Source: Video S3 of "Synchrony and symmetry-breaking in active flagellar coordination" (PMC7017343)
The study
The author compares how unicellular algae with 2, 4, 8 or 16 flagella use and coordinate them, filming free-swimming cells and cells held on micropipettes at high speed, and asks how flagellar activity relates to swimming behaviour.

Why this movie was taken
It belongs to a set of recordings of free-swimming cells, made to compare the movement repertoires of different species. It shows one cell of the marine alga Pyramimonas parkeae, which has four flagella in a cruciate (cross-shaped) arrangement. No genetic modification, drug or applied stimulus is mentioned for this recording. It is a single greyscale light-microscopy view with no fluorescent marker. The paper says free-swimming cells were imaged at kilohertz rates; the printed clock runs from 0 to 528 ms over 481 frames, about 1.1 ms per frame. The white bar at top right is a scale bar; its length is not given in the text available. Whether the small field is cropped to follow the cell is not stated. Cells can rotate and flagella can leave focus.

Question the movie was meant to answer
What does each visible flagellum do over this half second, and how do the cell body's position and orientation change?

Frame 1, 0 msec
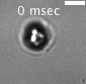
This is one *Pyramimonas parkeae* cell, a marine green alga that normally swims with four flagella set in a cross in a pit at its anterior end. In each flagellum, dynein motors slide microtubule doublets of the axoneme past one another to make bends. In related quadriflagellates, fibres linking the basal bodies help set the order in which flagella beat, while membrane excitation and calcium can switch the waveform or stop it. With inertia negligible at this size, the body moves almost only while flagella push on the water, so its motion is a direct readout of their activity. The recording asks which flagella act, when, and how the unprovoked cell moves as a result.

At the start, no flagellum reaches out into the surrounding water. The cell body is compact and rounded, its dark interior probably mostly chloroplast, with refractile inclusions that could be starch around the pyrenoid or other storage bodies. Thin curved lines follow the lower margin just outside the body, suggesting flagella folded back along the surface, although part of this could be optical fringe. Folded flagella fit either a resting cell or one between two strokes, and one frame cannot tell these apart; flagella above or below focus would be missed.

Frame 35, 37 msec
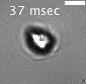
The cell is actively propelling and turning itself. By 37 ms the body has moved about a fifth of its length and turned roughly 35–40° counterclockwise, carrying its elongated refractile inclusions with it. These also change in apparent shape and the outline becomes longer and more angular, suggesting that the cell rolls or tilts as well.

The motion comes in steps: the body swings at about 3–12 and 18–28 ms and starts a third swing after 32 ms, with a slight slip back or unwinding between. Without inertia to smooth the motion, such steps fit discrete power strokes, with recovery strokes dragging the body partly back. Sustained turning implies unequal thrust around the cell axis.

A flagellum, or an overlapping group, briefly shows beyond the body. During the first swing a faint strand stands off the flank on the outer side of the turn at 6–9 ms, and just before the third a small loop bulges from the leading end at 33–34 ms. I cannot count flagella from these traces. In other work this species usually beats opposite flagella in pairs; that gait is not resolved here.

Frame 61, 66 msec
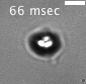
The cell keeps stroking, and a flagellum, or an overlapping group, can now be followed through its cycle. A loop emerges at the leading end at 47 ms and is swept in to the margin by about 51 ms; another emerges at 60–61 ms, opens into a strand by 63–64 ms and is back near the margin at 66 ms. The body slips back before and as the loop emerges and advances toward that side as the strand sweeps in, as expected if recovery carries the flagella forward and the power stroke sweeps them back along the body.

The repeat is about 14 ms, matching the spacing of the earlier steps. In a pipette-held cell of this species from the same study, one flagellum goes through the same loop-and-strand cycle about 63 times per second, so each step here is probably one full beat of the same flagellum or flagella, although the loop cannot be assigned to one.

The cell also continues counterclockwise, mostly at 47–53 and 60–67 ms. In the last swing its inclusions shorten and separate, suggesting that it also rolls or tilts. Each power stroke therefore probably delivers torque as well as thrust.

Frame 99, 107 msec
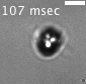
The cell keeps a steady stroke, and each stroke now plainly both turns and carries it. It swings at 73–81, 87–96 and 100–109 ms, with near-standstill or slight backsliding in between. This supports the roughly 14 ms repeat, about 70 strokes per second. Net travel is small, about a seventh of a body length, while the cell turns roughly 50–70° counterclockwise.

Individual inclusions separate, dim and brighten as they tilt through focus, so the body also rolls or tips. This is what unequal, slightly skewed flagellar thrust would produce, and probably makes the cell turn more than travel.

The same flagellar cycle comes with every swing. A loop emerges near the leading end at 73, 87 and 102 ms, opens into a long faint strand at 76–78, 90–92 and 104–106 ms while the body is turning fastest, and folds in against the flank on the outer side of the turn before the body stalls. The strand is thus in its power stroke during the swing, which explains why the cell is driven round toward the other side. Which of the four flagella it is, and whether opposite pairs alternate, remains unresolved.

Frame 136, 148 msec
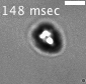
The cell keeps its stop-and-go beat, ratcheting forward and turning. Swings centred near 117, 131 and 145 ms alternate with slips back by 127 and 141 ms, so the roughly 14 ms repeat holds and backsliding is now plainer. With no inertia to carry it, the cell keeps only the difference between each power stroke and its recovery, here about an eighth of a body length over three beats.

Orientation ratchets too. The long axis swings counterclockwise by some 20–30° with each advance and partly unwinds between, netting perhaps 50–60°. The path bends the same way, as expected if asymmetric flagellar thrust steers the cell. The rounded end trails, so it is probably posterior.

The inclusions crowd together on advances and separate, at least partly, on slips, suggesting that each stroke also rocks the body out of plane. A faint strand stands off the outer flank at 117–120 ms, during the first swing, and a fainter trace appears beside the same flank at about 131–133 ms, so the outer flank probably still drives the turn. Bright bands along the flanks could be folded flagella or optical fringe. Pairing remains open.

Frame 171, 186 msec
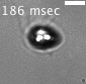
The cell keeps beating and now turns far more than it travels. Its long axis swings about 40–45° counterclockwise, while its centre advances only about a tenth of a body length. Turning comes at 155–161, 166–173 and 180–186 ms with little rotation between, so the roughly 13–14 ms stroke rhythm persists. The last step is the largest shift, towards the blunter end; the narrower end trails, supporting its identification as posterior.

The inclusions, nearly fused at 148 ms, open into a triangle by 161 ms and stay separate through later strokes. That weakens my earlier idea that they crowd together on each advance, and suggests a slower roll or tilt beneath the stroke-by-stroke rocking.

Faint strands appear beyond the leading end at 173 and 186 ms, with others along the flanks, consistent with flagella reaching outward and sweeping back. Several are probably active, with unequal thrust turning the cell, but the views are too faint and sparse to count them or test whether opposite pairs alternate.

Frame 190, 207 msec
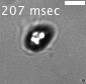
The cell completes about one clear stroke cycle, and its flagella can now be partly matched to the motion. It turns and advances until about 190–193 ms, slips slightly back by 201 ms, then swings again by 207 ms, fastest after 204 ms. The net result is about 45° counterclockwise and roughly an eighth of a body length of travel. The gap between swings looks nearer 17–20 ms than 14 ms, so this beat may be longer, though sampling makes that uncertain.

No flagellum stands clear at 193–198 ms. A faint loop then emerges at the blunt leading end at 201 ms, widens into an arc at 204 ms and lies as diffuse strands along the adjoining flank at 207 ms, as the body swings. This supports that end as anterior, with recovery followed by a power stroke. The strands lie on the outer side of the turn, where stronger thrust would steer the cell this way. Fainter lines on the opposite side leave its partners' activity, and pairing, unresolved.

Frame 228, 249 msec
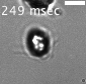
The cell keeps steering itself through one-sided beating, turning about 60–70° counterclockwise while advancing roughly a sixth of a body length, blunt end first. Swings centred near 219, 232 and 246 ms alternate with slight unwinding or stalls at 214, 228 and 242 ms, so the beat is back at about 13–14 ms after the single longer cycle of 17–18 ms between the 186 and 204 ms swings. The cell has now turned about once since the start and lies only about a fifth of a body length from where it began, so it is swimming in a tight loop.

The flagella follow the same cycle. A loop curls at the blunt end at the end of each setback, opens into a strand off the outer flank during the swing and folds back along the body. This strengthens the recovery-then-power-stroke reading. A short strand beside the inner flank changes much less, perhaps a less active flagellum, which would explain the turn.

The inclusions keep their pattern until 242 ms, then rearrange by 249 ms, so mostly in-plane turning gives way to a roll or tilt. A second body, probably another cell, enters beyond the trailing end from 228 ms. The rhythm does not visibly change, though flow from the neighbour could contribute to the last step.

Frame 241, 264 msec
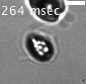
The cell completes one beat whose outer-flank stroke can now be followed. From 249 to 257 ms the body barely advances, although its inclusions rearrange, suggesting a roll or tilt. At 257 ms a tight flagellar loop stands out beside the blunt end, as expected late in recovery; by 259 ms it has opened into a long, nearly straight strand, which then sweeps back along the flank to 264 ms. The body moves mainly during this sweep, turning about 30–35° counterclockwise and advancing roughly a sixth of its length. This directly supports outer-flank power strokes steering the cell. The doubled strand could be two flagella or one with optical edges; the inner-flank strand again changes less, and pairing stays unresolved.

The intruder is clearly another cell, with inclusions and its own looping flagella. It closes in from behind, and a faint flagellum reaches into the gap at 257 ms. Its flow may add to the push, but no contact is clear, and the focal cell keeps its roughly 14–15 ms beat.

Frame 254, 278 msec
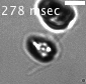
The cell starts another one-sided power stroke, and its flagellar attachment site may now be visible. The last stroke's strand folds out of view by 268 ms, and the body slips slightly backward until 273 ms. A tight flagellar loop then emerges beside the blunt end, opens into a hook by 275 ms and extends as a long, doubled strand toward the outer flank by 278 ms. The body moves mainly during this opening, turning about 15° counterclockwise and advancing roughly a tenth of its length; the stroke is unfinished. Loops at 257 and 273 ms put the beat near 16 ms. A notch at the blunt end by 278 ms is probably the flagellar pit, strengthening its identification as anterior.

The neighbour advances about a third of its width, its own loops unfolding into strands between 273 and 278 ms. One reaches the focal cell's inner flank, so touch or flow could affect this turn. Strands overlap there, so inner-flank activity and pairing remain unresolved.

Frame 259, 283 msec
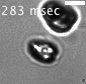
The cell finishes the power stroke begun at about 275 ms. The strand on its outer flank, long and extended at 278 ms, draws in with a hooked tip by 280 ms and lies close along the body from about 282 ms. The body moves mainly while that strand is still sweeping inward, up to about 281 ms, then almost stalls, as expected without inertia once the flagellum has little water left to push. It gains roughly a twelfth of its length, notched end first, but turns only about 5–10° counterclockwise, less than in most earlier strokes.

The neighbour advances in roughly the same direction and slows at about the same time, keeping the gap narrow without clear contact. Its flow may therefore have added to this step and reduced the turning, so the motion cannot be credited to the outer-flank flagella alone. The strand in the gap fades by 280 ms, and it could have belonged to either cell, so inner-flank activity and pairing stay open.

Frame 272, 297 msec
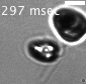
The cell runs through a recovery phase and starts another one-sided power stroke. From 283 to 293 ms it slips backward by about a twentieth of its length and unwinds roughly 8° clockwise, with no flagellum standing clear until a loop emerges beside the notch at 293 ms. The loop lengthens with a hooked tip by 295 ms and extends as a long, doubled strand by 297 ms. Meanwhile the body swings about 20° counterclockwise and advances roughly a tenth of its length, so the interval's net gain is mostly rotation. Loops emerging at the notch mark it more firmly as the flagellar pit.

The beat is slowing. This swing comes about 20 ms after the one before, which itself came 16–17 ms after its predecessor, against the usual 14 ms. The delay falls in the recovery phase, when the body lingers with its flagella folded, and it coincides with the neighbour drawing alongside; whether the neighbour causes it cannot be told.

The neighbour keeps advancing while the focal cell slips back, so its flow alone cannot explain this motion. The inner flank shows no comparable extended strand, but pairing remains unresolved.

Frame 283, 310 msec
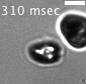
The cell finishes its one-sided power stroke and then almost stops, as expected once no flagellum is pushing effectively. The long strand seen at 297 ms shortens toward the outer flank by 300 ms and lies against the body by about 303 ms. Over the same few milliseconds, the body turns roughly 10–12° counterclockwise and shifts about a fifteenth of its length, notched end leading. From 303 to 310 ms it barely moves, unwinding only 2–4°, probably during early recovery with the flagella folded close to its surface. No new loop stands clear 17 ms after the last emerged, which fits the slower beat of about 19 ms better than 14 ms. The inclusions keep their arrangement, so this turn is mostly in plane.

The neighbour keeps gliding past and rolling while the focal cell stalls, so its flow contributes little here. Faint strands beyond the notch at 300–303 ms could belong to either cell, leaving inner-flank activity and pairing unresolved.

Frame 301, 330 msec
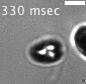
The cell makes one much weaker stroke instead of stopping altogether, then beats at full strength again. From about 308 to 315 ms the body turns only about 4° counterclockwise, against 20–30° in an ordinary swing, and gains almost no ground; it then unwinds about 5° by 324 ms. Over 313–320 ms a thin strand peels slightly away from the outer flank, staying close to the body, and is gone by 321 ms, so a flagellum probably swept along that side without extending. This small swing comes about 15 ms after the last full one and 17–18 ms before the next, so the oscillator probably kept cycling while the stroke lost amplitude.

A loop emerges beside the notch at 325–326 ms, with a slight backslip, and becomes a long strand off the outer flank by 330 ms. The cell swings about 12–13° counterclockwise by then.

The neighbour lay against the anterior end as the weak stroke began and glides away throughout. It may have blocked or disturbed the stroke mechanically; a brief change in the cell's own excitability or calcium could do the same, and this movie cannot separate them. One small inclusion fades and the rest regroup by 330 ms, indicating some roll or tilt. Pairing remains unresolved.

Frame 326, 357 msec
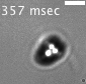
The cell resumes regular one-sided beating at full strength, completing one stroke and starting the next. The strand extended off the outer flank at 330 ms is gone by 334 ms. The body then slips slightly backward by 338 ms as a bright spot, probably a recovering flagellar loop, appears in the notch. The strand is out again at 343 ms, and the body swings counterclockwise until 348 ms. Spot and slight backslip return at 353 ms, strand and swing at 357 ms. Strands at 330, 343 and 357 ms put the beat back near 13–14 ms, so the oscillator is at its earlier pace straight after the weak stroke.

The cell nets roughly 33–35° of turn and about a tenth of a body length. Its inclusions round up and draw together while the outline keeps its length, so the cell probably rolls about its long axis more than it tilts.

The neighbour leaves view as the rhythm recovers; its approach may have caused the slowing and the weak stroke, but one passage cannot show that. Faint inner-flank traces leave pairing unresolved.

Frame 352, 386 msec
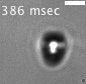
The cell holds its recovered rhythm through two more full beats, so the weak stroke looks like an isolated interruption, with no sign of lasting slowing. The body slips back and unwinds slightly by 367 and 381 ms, when the anterior notch shows again. By 371 and 386 ms a faint strand reaches out from the outer flank and the body has swung counterclockwise. With the one at 357 ms, these strands are 14–15 ms apart. The cell nets about 40–45° of turn but only roughly an eighth of a body length. It does this with the neighbour gone, so its own one-sided beating is enough to explain the steering.

The body probably also rolls as it turns. The three separate inclusions change little during the slips, but merge by 371 ms and again rearrange by 386 ms, when the one nearest the outer flank has dimmed to a grey streak. Recovery does not visibly undo this, so the power stroke probably sweeps somewhat out of plane, although the cell is also slowly leaving focus, which would help the inclusions blur together. The inner-flank flagella, and so pairing, remain unresolved.

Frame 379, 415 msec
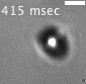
The cell keeps its steady one-sided beat for two more strokes. The strand that reached off the outer flank at 386 ms is gone by 391 ms, and the body slips slightly backward by 396 ms, as recovery should cause. It swings counterclockwise by 400 ms, eases back by 409–411 ms and swings again by 415 ms. A faint smear, probably the flagellum going out of focus, reaches beyond the outer flank with both swings, at 399–401 and 413–415 ms. The swings fit the 14–15 ms rhythm, netting roughly 40–45° of turn and about a sixth of a body length of travel.

The two merged inclusions shrink to one compact spot. Further roll could do this, but the cell edge also softens steadily, so loss of focus probably contributes; the outline stays as long relative to its width as before, which gives no sign of tilt toward the viewer. The grey streak I took for a dimmed inclusion opens onto the margin as a clear notch by 415 ms, so it was probably the flagellar pit or a groove between the anterior lobes, seen obliquely. With it now on the outer flank, the blunt outline alone no longer marks the anterior. No flagellum can be followed through a whole beat, so pairing remains unresolved.

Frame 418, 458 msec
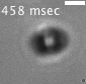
The cell keeps its beat for three more strokes, and each still turns and carries it much as before. It swings counterclockwise at 422–432, 437–447 and from 451 ms, with stalls or slight reversals between. The roughly 14–15 ms rhythm therefore holds, netting about 60–65° of turn and around an eighth of a body length of travel, with the path bending along with the long axis.

The single bright inclusion dims to grey, mostly at about 440–450 ms, while the cell edge goes on softening as it has for many beats. The outline keeps its proportions, so the cell is probably drifting out of the focal plane rather than tipping end-on. A grey streak also appears opposite the notch, beyond the inclusion. This species has a lobed body and chloroplast, so these may be clefts between lobes, and some roll about the long axis is possible. My identification of this late notch as the flagellar pit is therefore less secure.

A bright spot in the notch at 422 ms could be a recovering flagellar loop, but no flagellum can be followed, leaving pairing unresolved.

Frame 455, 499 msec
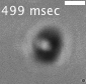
The cell keeps beating, finishing two more strokes and most of a third, and goes on steering round a tight curve. It turns counterclockwise by about 30° at 466–475 ms, nearly as much at 481–490 ms, and is partway through another swing from 494 ms, unwinding slightly in between. The 14 ms rhythm therefore persists, and the net turn is roughly 60°.

The notch and inclusion turn with the outline almost as a rigid unit, so there is little further tipping or rolling about the long axis, although the streak opposite the notch fades and the inclusion brightens modestly. The centre shifts by about an eighth of a body length, along the long axis rather than toward the notch, so the notch is still a weak anterior marker. Travel and turn per beat are close to earlier values, the path has swung round with the long axis and the outline is as elongated as before. Continued one-sided steering therefore explains this turning; roll about an axis tilted toward the viewer is not needed, though the blur leaves some possible.

A faint haze beyond the notch at 499 ms could be a defocused flagellum, but none can be followed, so pairing remains unresolved.

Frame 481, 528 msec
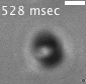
The cell keeps up its beat to the end of the recording, finishing one turning step, making another full one and starting a third. It swings counterclockwise until about 504 ms, by nearly 30° at 508–518 ms, and again from 524 ms, with slight unwinding before each. The 14–15 ms rhythm has thus lasted about 190 ms since the weak stroke, with full-sized swings. The centre shifts by about an eighth of a body length, along the long axis and across the notch's direction, so the cell is still moving lengthwise as it turns.

A haze beyond the notch is clear at 499 ms, weak at 503–509 ms and stronger again at 513 and 528 ms. Its return with the swings makes a defocused flagellum more likely, though a fringe turning with the body could contribute.

Over the half second, unequal strokes have taken the long axis through nearly two full turns and the cell round two small, overlapping loops, with one beat much weaker than the rest. How its four flagella are paired remains unresolved.

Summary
*Pyramimonas parkeae* swims by bending its flagella with dynein. Without inertia, the body moves almost only while they push. This cell beat from the start, advancing and turning in steps about 14 ms apart (roughly 70 per second), with slight slips between them. With most steps a flagellar loop emerged at the blunt, leading end, opened into a strand, then swept back along the outer flank while the body swung 20–30° counterclockwise. This showed by 6–9 ms, was clearest at 257–303 ms and lasted until about 400 ms; no comparable sweep appeared on the inner flank. Such uneven thrust explains the persistent turning.

A neighbour entered at about 228 ms. As it drew alongside, the beat lengthened to 16–17 and then 20 ms. At 308–315 ms came one very weak stroke: a strand stayed close to the outer flank and the body turned only about 4°. Full strokes resumed from 325 ms at 13–14 ms. From about 340 ms the cell slowly left focus, but its swings and curved path continued. Overall it turned nearly twice, tracing two small loops, and ended about half a body length from its start.

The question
Partly answered. Body movement is clear: stepwise counterclockwise turning, tight looping with little net travel, intermittent roll or tilt, and one much reduced stroke. Three-dimensional orientation is uncertain, especially late.

Flagellar activity is only partly visible. One flagellum, or an overlapping group, on the outer flank makes about one recovery and one power stroke per step. An inner-flank strand changed less at 249–264 ms, but a halo and the neighbour obscure that side at other times, and flagella beating toward or away from the viewer would be missed. The four were never separately visible, so their number in use, order and pairing remain unresolved.

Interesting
1. The beat slowed and one stroke nearly failed as a neighbour passed, then recovered quickly. The weak swing kept roughly to the rhythm, so stroke amplitude failed more than timing. Contact could have blocked the flagellum, or calcium or excitability could have reduced its stroke; chance is equally possible. The weak stroke is fairly certain, its cause very uncertain. Many encounters, controlled micropipette touch or flow, and calcium removal would test this.

2. The cell turned one way throughout. Unequal flagellar drive, a nearby surface, or roll seen obliquely could each contribute. Uneven thrust is well supported through most of the recording, because sweeps recur on the outer flank and the path bends with the body. Three-dimensional tracking at different distances from the chamber walls, with all flagella imaged, would separate them.

3. Each 14 ms step is probably one full beat of the same outer flagellum. In a pipette-held cell from the same study, one flagellum repeats its loop-and-strand cycle about 63 times per second, opposite flagella mostly swing together and the two pairs alternate. If this cell does the same, one pair may beat largely out of view here and the inner partner may be weak. Confidence is moderate for the beat, low for the gait. Holding the cell with its anterior facing the objective, and tracking each flagellum at kilohertz rates, would decide.

